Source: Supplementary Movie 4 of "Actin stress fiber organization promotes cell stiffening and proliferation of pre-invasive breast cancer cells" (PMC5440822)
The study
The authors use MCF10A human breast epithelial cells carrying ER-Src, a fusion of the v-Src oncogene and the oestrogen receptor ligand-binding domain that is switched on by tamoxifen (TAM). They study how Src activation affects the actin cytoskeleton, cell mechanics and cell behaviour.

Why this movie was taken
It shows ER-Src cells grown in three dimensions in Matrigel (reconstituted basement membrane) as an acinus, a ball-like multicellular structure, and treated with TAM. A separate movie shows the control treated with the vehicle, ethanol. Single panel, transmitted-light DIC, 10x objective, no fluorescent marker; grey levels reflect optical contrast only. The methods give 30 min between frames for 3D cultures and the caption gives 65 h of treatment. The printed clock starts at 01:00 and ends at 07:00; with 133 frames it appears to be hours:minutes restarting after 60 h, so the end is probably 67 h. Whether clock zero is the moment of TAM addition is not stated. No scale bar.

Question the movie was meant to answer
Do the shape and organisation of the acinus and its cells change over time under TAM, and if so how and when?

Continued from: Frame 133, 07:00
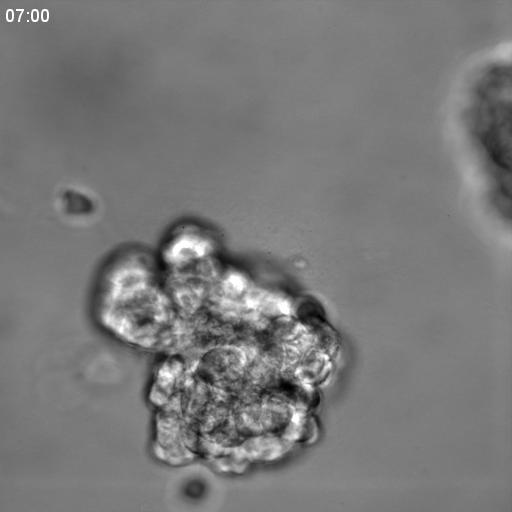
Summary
An acinus keeps its shape by balancing junctions between cells, adhesion to matrix and actomyosin tension. TAM frees ER-Src, which is known from other work to alter all three. At 01:00 the MCF10A cells form a compact, nearly round acinus. Until about 26:30 they rearrange as one cohesive tissue, with lobes and a pale outer layer appearing and merging back. From 29:30 to 35:00 the acinus becomes wider and angular, and a small attached body on its shoulder twice extends and retracts a ragged process. By 42:00 surface cells round up and deep clefts cobble the upper half. One cell separates at 44:30 and migrates outward. From 51:00 the mass divides into lobes, but many bulges flatten back. After the clock restarts, a second body is clear by 04:00 and a third by 06:00 (probably 64 and 66 h). An ethanol-treated acinus grows and lobes too, but keeps a smooth rim and sheds no visible cell. Weakened, still re-forming junctions under uneven tension probably explain the difference, but neither junctions nor tension was measured.

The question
The movie answers largely for shape. The acinus is nearly round at 01:00, broader and angular at 35:00, lobed with rounded surface cells at 51:00 and 59:30, and deeply cleft with two detached bodies in view at 07:00. Its profile grows by roughly 60%, and that of the ethanol control by nearly 50%, so growth and early lobing are not specific to TAM. What sets the TAM acinus apart is a rim that loses its smoothness, with cobbling mostly after about 36 h and cell release from 44:30. The authors report extrusion 45 h after treatment, so the clock probably counts from about TAM addition. Internal organisation is less certain: the control develops a radially arranged outer cell layer that is not evident here, but one DIC plane cannot exclude a hidden lumen, and focus shifts and overlap affect apparent clefts. No collective invasion is seen. One acinus per condition supports a TAM effect but cannot show how variable it is.

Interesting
First, loosening is reversible: the furrow-end cell becomes nearly spherical at 57:30, then flattens back from 58:00. Junctions may cycle rather than simply disappear. I am fairly sure of the shape cycle but not the mechanism; E-cadherin and myosin reporters imaged in 3D, with myosin inhibition, would test it.

Second, the first escapee leaves a faint trail (46:00 to 51:00), and the second leaves later on the same side at a similar speed, becoming wedge-shaped at 07:00. Escapees might use a weakened site or altered matrix. Motility of the first is likely, but a shared route is a guess; cell tracking with labelled matrix, a protease inhibitor and a death marker would test it.

Third, a cell at the field edge, probably the first escapee, returns about every 1.5 h from 56:00 to 02:00, each time rounded and then elongated before it leaves. Once away from the acinus it may turn in place, alone or as a pair. The rhythm is clear but the cell's identity and true period are not; a wider field and frames every few minutes would test it. A large body, probably another acinus, shows as a pale halo at the opposite edge from about 31:00 and advances to the end; a neighbour also enters the control's field, so ordinary growth may explain it.

